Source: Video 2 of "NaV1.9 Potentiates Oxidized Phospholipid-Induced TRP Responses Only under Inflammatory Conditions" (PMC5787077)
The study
The authors culture sensory neurons from the dorsal root ganglia (DRG) of adult wild-type and NaV1.9 (sodium channel) knockout mice. They test how oxidized phospholipids, irritants that act on the TRPA1 and TRPV1 channels, affect the neurons' calcium and electrical activity, with or without inflammatory mediators.

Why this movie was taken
It is an example from the fast calcium imaging experiments. The neurons (wild type, according to the text) were pretreated with inflammatory soup (bradykinin, histamine and prostaglandin E2; about 30 min in the methods) and then given an acute stimulus of the oxidized phospholipid PGPC (10 µM in the matching figure). The fast-imaging methods name the calcium indicator Oregon Green 488 BAPTA-1, brighter when calcium rises, a 20x objective and 5 images per second under continuous perfusion. Single panel, pseudocoloured; the colour scale is not given, but blue to green to red is probably low to high signal. Printed clock 0 to 292 s. The time of PGPC addition is not stated, and there is no scale bar.

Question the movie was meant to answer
Does calcium in the pretreated neurons change when PGPC is applied, and if so in which cells, with what time course and for how long?

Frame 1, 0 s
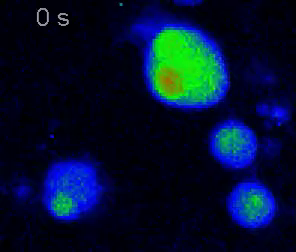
These are sensory neurons from adult mouse dorsal root ganglia, whose rounded cell bodies lost their original axons during dissociation. In the animal, such neurons carry touch, temperature and pain signals to the spinal cord; many small ones are nociceptors that express TRPV1, some with TRPA1. When irritants open these channels, calcium and sodium enter and depolarize the membrane. NaV1.9, a sodium channel active near resting potential, can amplify that depolarization toward firing, and spikes then admit more calcium through voltage-gated channels. Bradykinin, histamine and prostaglandin E2 act through G-protein-coupled receptors and, in other work, sensitize this machinery through kinases such as PKC and PKA. The experiment asks whether PGPC raises calcium in neurons primed this way.

At 0 s, four main cell bodies hold dye: one large neuron and three smaller ones, two of them neighbours below it. The large neuron is brightest, but Oregon Green BAPTA-1 is not ratiometric, so dye loading and cell thickness could explain this as well as higher calcium. The compact brighter region in the large neuron and in the isolated smaller one is probably the nucleus, where this dye often appears stronger. This frame gives a starting level for each cell; whether they are quiet or spontaneously active cannot yet be judged.

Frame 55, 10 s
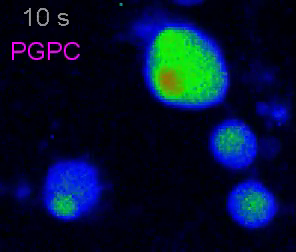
The four neurons hold calcium steady through these 10 s, so they appear quiet at rest despite the inflammatory pretreatment: each cell body keeps its starting signal, with nothing beyond flicker. Bursts of spikes would probably have left calcium raised for a second or more, but isolated spikes or small subthreshold depolarizations could go undetected. If the mediators have sensitized these cells, that priming is not driving obvious calcium activity here. The large neuron's stronger signal is also steady, which fits a stable resting level or heavier dye loading rather than an ongoing transient.

The PGPC label appears at 10 s, apparently marking the start of application, so the preceding seconds serve as each cell's baseline. No neuron has responded yet, as expected at onset: the lipid must still arrive by perfusion and probably insert into the membrane before it can influence channels such as TRPA1 and TRPV1.

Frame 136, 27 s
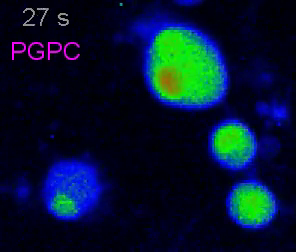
The two small neighbouring neurons have begun to respond, about 11 s after the PGPC label appeared, while the large neuron and the isolated smaller one stay at their resting calcium. The lower neighbour goes first: its calcium is up at 21 s, back near baseline by 24 s and up again at 27 s, when the upper neighbour joins for the first time. The lower cell's solo start argues against a shared artefact or tight coupling between the two.

A rise that clears within about 3 s looks more like a short burst of spikes than steady influx. Probably PGPC opens TRPA1 or TRPV1, the current depolarizes the membrane, perhaps helped by NaV1.9, and spikes admit calcium through voltage-gated channels; pumps and buffers then remove it. Release from internal stores remains possible, as calcium imaging alone does not show spikes. The selectivity may reflect which neurons carry these channels, though slower responders could still appear.

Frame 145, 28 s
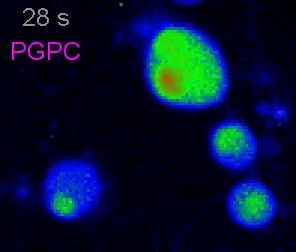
The two small neighbouring neurons are now clearing the calcium that entered in their latest burst. Their signal falls across both cell bodies within about a second, quickest at first, while the PGPC label stays on. So the lipid is not holding calcium high: whatever admitted it has paused, and removal now outpaces entry. That favours brief, spike-driven influx over a large steady current through TRPA1 or TRPV1, though a smaller depolarizing current could persist. In other work on DRG neurons, plasma-membrane calcium pumps are the main exit for small loads, helped by uptake into the endoplasmic reticulum, while mitochondria join in mainly when the load is larger (PMC3481352). The pumps are probably doing most of the work here.

The core of each cell stays brighter than its rim, probably because the nucleus and the thicker centre hold more dye signal. The neighbours decline together, so a shared trigger or some coupling remains possible for this event. The large and isolated neurons show no clear change, which makes a field-wide artefact unlikely.

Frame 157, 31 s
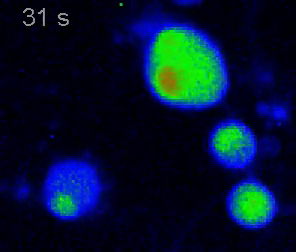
The two small neighbouring neurons are now producing calcium transients with different shapes and peak times, so each appears to set its own firing. Both begin to rise again at about 29 s, but the upper cell jumps to its peak within about 0.6 s, while the lower climbs in steps over nearly 2 s and peaks at about 30 s, as the upper is already clearing. The near-common start keeps some shared trigger or weak coupling possible; the different courses argue against the two cells being tightly locked. The upper cell's abrupt rise fits a compact burst of spikes on a sustained depolarization, probably carried by TRPA1 or TRPV1 and perhaps supported by NaV1.9, and the lower cell's stepwise climb fits a more drawn-out burst. Release from stores could also repeat like this.

As calcium falls, the outer cytoplasm dims before the core, most clearly in the upper cell. Extrusion at the plasma membrane and slower clearance from the nucleus would explain this, though cell thickness may contribute.

The PGPC label is gone at 31 s, suggesting a 20 s application, but lipid held in the membrane could outlast it. The large and isolated neurons still show no clear response.

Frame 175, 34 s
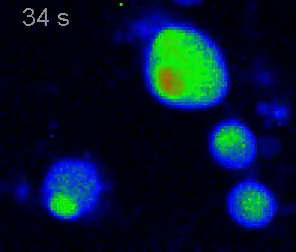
The isolated smaller neuron now joins the response, about 24 s after the PGPC label appeared and nearly 4 s after it went, so it was a slow responder rather than a non-responder. Its calcium stays at baseline until 34 s, then jumps within about half a second in both the cytoplasm and the off-centre, probably nuclear, region. A long wait followed by an abrupt rise suggests a threshold: lingering lipid probably depolarizes the cell slowly, perhaps with NaV1.9 helping, until it spikes and voltage-gated calcium channels open. Sudden release from stores could look similar.

The two neighbours are meanwhile recovering. The upper cell fires one more transient at 31 s, then clears over about 3 s, its outer cytoplasm ahead of its core; the lower cell declines over the same period without a new rise. Their drive may be weakening as PGPC washes away, or this may be only a longer pause between bursts. The large neuron shows no clear response.

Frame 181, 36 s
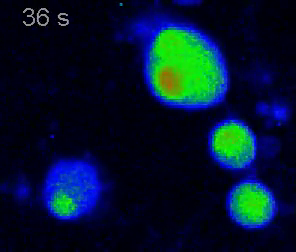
The two neighbouring neurons fire again about 5 s after the PGPC label went, so their quiet spell was a pause between bursts rather than the end of the response. Both are still clearing calcium at 35 s, then rise across the whole cell body by 36 s, within about 0.6 s. Lipid retained in the membrane, or not yet washed away, probably keeps them depolarized near threshold, with sensitized TRP channels and NaV1.9 as candidate contributors. Their joint rise revives the possibility of coupling or a shared trigger, but two cells firing every few seconds will sometimes coincide.

The isolated neuron is already recovering from its first transient: its cytoplasm dims by 35 s, while the probable nucleus is still clearing at 36 s. Nuclear calcium leaves largely through pores into the cytoplasm, which could add a lag. In hippocampal neurons, however, calcium crossed the nuclear envelope with no measurable delay (PMC1950097), so greater thickness or a different dye response in that region could be the reason instead. Such quick recovery favours a brief burst over lasting influx. The large neuron still shows no clear transient.

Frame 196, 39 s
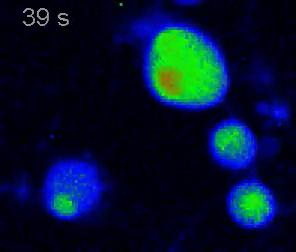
The two neighbouring neurons part company again, which makes tight coupling an unlikely explanation for their joint rise. The lower cell begins to clear its calcium, then takes in another pulse at about 37 s, within roughly 0.6 s, while the upper cell keeps declining straight through it. Each cell therefore probably reaches firing threshold on its own. A second rise on an unfinished decay also shows how closely spaced bursts can sum and hold calcium up longer, without any lasting influx.

By 39 s both are recovering. In the upper cell the cytoplasm has largely dimmed by 37 s, while its off-centre, probably nuclear, core fades more slowly over the next 2 s. The isolated neuron's probable nucleus also continues to fade, with no second transient. So PGPC's effect outlasts the label by at least 6 s in the lower cell, probably through retained or slowly washed-out lipid. The large neuron remains without a clear response.

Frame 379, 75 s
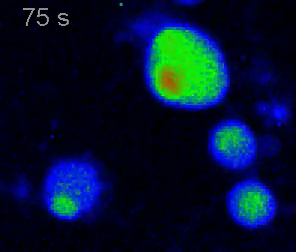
All three responders keep firing well after PGPC: the lower neighbour so often that its transients pile up, the upper neighbour and the isolated cell as separate events. The lower cell peaks about ten more times between 40 and 61 s, commonly 1 to 4 s apart. Each new pulse arrives before the last has cleared, so its core never falls below about half of its peak rise. What looks like a plateau is therefore a summed train, which supports repeated spike bursts, though a small steady TRPA1 or TRPV1 current beneath them is not excluded. After the last pulse at 61 s it clears most of the load within about 6 s, but at 75 s its core still holds roughly a third of the peak rise.

The upper cell fires at 40 and 46 s, rests for some 14 s, then fires once more at 60 s with undiminished size before recovering. A full-sized event after so long a gap looks like a threshold process whose drive is fading, rather than a response shrinking in size. The isolated cell fires at 43, 57, 65 and 73 s, each transient rising in about a second or less and clearing within a few seconds.

The three cells have separate intervals and stop at different times, so each probably reaches threshold on its own. Activity more than 40 s after the label went points to lipid retained in the membrane, slow washout or firing that sustains itself. The large neuron shows only a slow, slight creep in signal and no transient.

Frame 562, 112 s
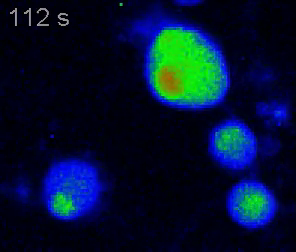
The isolated neuron is now the only one still firing, while both neighbours stay quiet. It produces transients at 79 and 97 s, each raising calcium in its cytoplasm and its probable nucleus and clearing within a few seconds. Its events are becoming sparser and smaller: earlier gaps were about 7 to 14 s, this one is 18 s, and the rise is about two thirds of its first one. That fits a depolarizing drive that is running down, with fewer spikes in each burst, about 66 s after the label went. It was the slowest cell to start and is the last to stop, as expected if the lipid's effect builds and fades more slowly in it, though this is a guess.

The lower neighbour has stopped bursting but has not returned fully to rest. Its core stays above its starting level through 112 s, by roughly a quarter of its peak rise, and falls only slowly. After a heavy load, slow release from mitochondria is a plausible reason; in other work on sensory neurons, a shoulder on the decay marks mitochondrial buffering (PMC3481352). A weak remaining influx could do the same. The upper neighbour is close to its starting level. The large neuron shows no transient, consistent with a non-responder.

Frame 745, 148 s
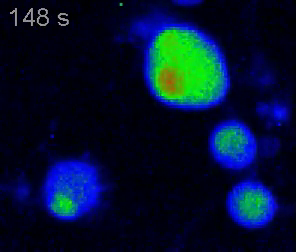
All four neurons are free of calcium transients from 112 to 148 s. The isolated cell has now been silent for about 50 s, well beyond its longest earlier gap of 18 s, so its drive has probably fallen below firing threshold, through loss of lipid from the membrane, desensitization of its target channels, or both. Whatever priming the inflammatory mediators left behind is not enough on its own to restart obvious calcium activity in this interval.

The lower neighbour continues to clear the remainder of its load: its core dims slightly but steadily, from about a quarter to about a fifth of its peak rise above baseline. Dye bleaching is an unlikely cause, because the large neuron does not dim over the same time and the upper and isolated cells barely change. Slow discharge from mitochondria or a small, fading influx are the likelier explanations. The large neuron shows no transient.

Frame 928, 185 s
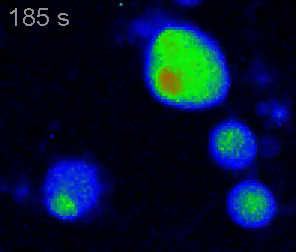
The isolated neuron fires once more, at 163 s, after some 65 s of silence. Calcium rises in its cytoplasm and its probable nucleus over about a second and clears over roughly 2 s, much like its earlier transients, so the cell can still reach threshold more than two minutes after the PGPC label went. A trace of retained lipid in a sensitized cell could do this. So could spontaneous firing in a neuron primed by inflammatory mediators, and one isolated event cannot tell them apart.

The neighbours stay quiet, so the event belongs to this cell alone and is not a field-wide change. The lower neighbour's core is nearly level, still slightly above its starting value. The quick recovery and the retained dye in all cells fit intact membranes, so PGPC probably acted as a reversible stimulus rather than by making the cells leaky. The large neuron shows no transient.

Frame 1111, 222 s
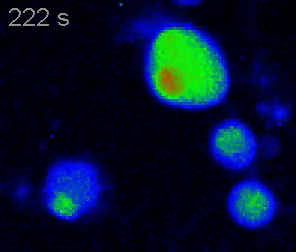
The four neurons stay quiet from 185 to 222 s, with no transient in any cell body. The isolated cell has not repeated its single event of 163 s, and the neighbours have now been silent for about 160 s.

The way the activity thinned out is the best sign here that PGPC caused it. The neighbours' transients all fell within about 50 s of the label's appearance, and most of the isolated cell's within about 90 s, each cell falling silent afterwards. The baseline before the label lasted only about 10 s, too short by itself to exclude spontaneous firing, and the lone event at 163 s shows that occasional late firing does occur. A response to the solution change cannot be excluded without a vehicle control. The large neuron still fits a non-responder, but no depolarizing test has shown that it can raise its calcium, so its silence may not reflect missing TRPA1 or TRPV1.

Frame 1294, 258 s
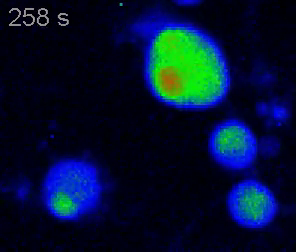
The four neurons have no transient from 222 to 258 s. The neighbours have been quiet for more than three minutes and the isolated cell for about 95 s. The lower neighbour's core settles a little further, to roughly a tenth of its peak rise above baseline, so the last part of its load has taken minutes to clear.

This long rest helps explain the bright, probably nuclear, regions in the large and isolated neurons. Both keep their contrast with the surrounding cytoplasm long after the isolated cell's last transient. Free calcium evens out across the nuclear envelope quickly, within the time between images in hippocampal neurons (PMC1950097), so the lasting difference probably reflects how the dye accumulates or fluoresces in the nucleus, rather than calcium trapped there. The slower fading I described after the transients remains a separate, kinetic effect, because it ended at this resting contrast. It also means that brightness should be compared with each region's own baseline, not between regions or cells.

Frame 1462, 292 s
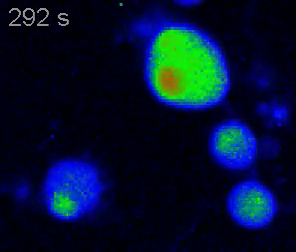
The four neurons end the recording quiet, with no transient in any cell from 258 to 292 s. The neighbours have been silent for about 230 s and the isolated cell for nearly 130 s; the lower neighbour is close to its starting level but still very slightly above it.

Over the whole movie, calcium rose in three of the four primed neurons after PGPC. The lower neighbour started about 11 s after the label, the upper after about 17 s and the isolated cell after about 24 s. The upper fired seven transients up to 60 s. The lower fired about fifteen up to 61 s, crowded enough to sum, and kept a slowly clearing remainder for minutes. The isolated cell fired eight: seven up to 97 s and one at 163 s. These separate rhythms and stopping times suggest that each cell reached threshold by itself, probably through TRPA1 or TRPV1 depolarization and spike-driven calcium entry, and the return towards rest fits a reversible stimulus. Whether the inflammatory mediators were needed, or NaV1.9 amplified the response, cannot be told from this movie: that requires unprimed and knockout neurons.

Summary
Dorsal root ganglion neurons detect irritants through channels such as TRPA1 and TRPV1. Their current depolarizes the membrane, and spikes then admit calcium through voltage-gated channels; in other work, inflammatory mediators lower the threshold for this. Here four primed neurons rested quietly until the PGPC label appeared at 10 s. The lower of two small neighbours responded first, at 21 s; the upper joined at 27 s and the isolated smaller neuron at 34 s, after the label had gone (by 31 s). All three fired repeated transients, most rising within about a second and clearing over a few seconds. The upper cell fired seven, the last at 60 s after a 14 s pause. The lower fired about fifteen up to 61 s; from 40 s they came so close that they summed into an apparent plateau, and a small remainder cleared over minutes. The isolated cell fired at 34, 43, 57, 65, 73, 79 and 97 s, and once more at 163 s. The large neuron showed no transient. Lipid activation of TRP channels driving spike bursts is the likeliest mechanism, but only calcium was measured. In other work the parent mixture OxPAPC acted chiefly on TRPA1 and only weakly on TRPV1, and PGPC itself activated TRPA1 (PMC5511297).

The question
Largely answered for these four cells. Calcium rose in three of four pretreated neurons after PGPC, in each as a train of brief transients rather than one sustained rise. The response lasted until about 60 s in the neighbours and 97 s in the isolated cell, with one later event at 163 s. Frames at 0 to 10 s show the baseline, 21 to 61 s the neighbours' trains, 34 to 97 s the isolated cell's, and 163 s its last event. Causation is less certain: the baseline is only 10 s, there is no vehicle control, and four cells are few. The paper's companion movie helps: its neurons are quiet for about 35 s, then three of them fire similar brief transients within about 2 to 10 s of a PGPC label. Its caption names no inflammatory pretreatment, so repeated transients may not require it, but without matched unprimed and knockout neurons the roles of pretreatment and NaV1.9 remain unanswered.

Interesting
First, PGPC evoked discrete, repeated transients, and the lower cell's apparent plateau was a summed train. In the companion movie capsaicin, which opens TRPV1, instead drove a rise that stayed high for over a minute, and the marked cell fired to both PGPC and the TRPA1 agonist AITC with no such capsaicin rise. This could mean that PGPC opens a small TRPA1 current that brings cells to spike threshold; confidence is moderate, since dose and spiking are unknown. TRPA1 and TRPV1 antagonists during patch recording, with sodium or calcium channel blockers or store depletion, would test it.

Second, activity outlasted the label by about 30 s in the neighbours and 66 s in the isolated cell, which started last and stopped last. Lipid held in the membrane could explain this, but slow washout or intrinsic firing could too; confidence is low. The companion movie also shows firing that outlasts the labels. Tracking the perfusion with a dye, stripping lipid with albumin, or adding antagonists after PGPC would test it.

Third, the isolated cell's probable nucleus cleared more slowly than its cytoplasm in nearly every transient, over about 1 to 2 s, and the upper cell's core lagged in some. Bursts may therefore prolong calcium signals to gene regulation. The lag is fairly sure, but its cause is not: thickness and dye response could contribute, and hippocampal neurons show no barrier at the nuclear envelope (PMC1950097). Its function is a guess. Confocal imaging with a nuclear marker and phospho-CREB staining would test both.

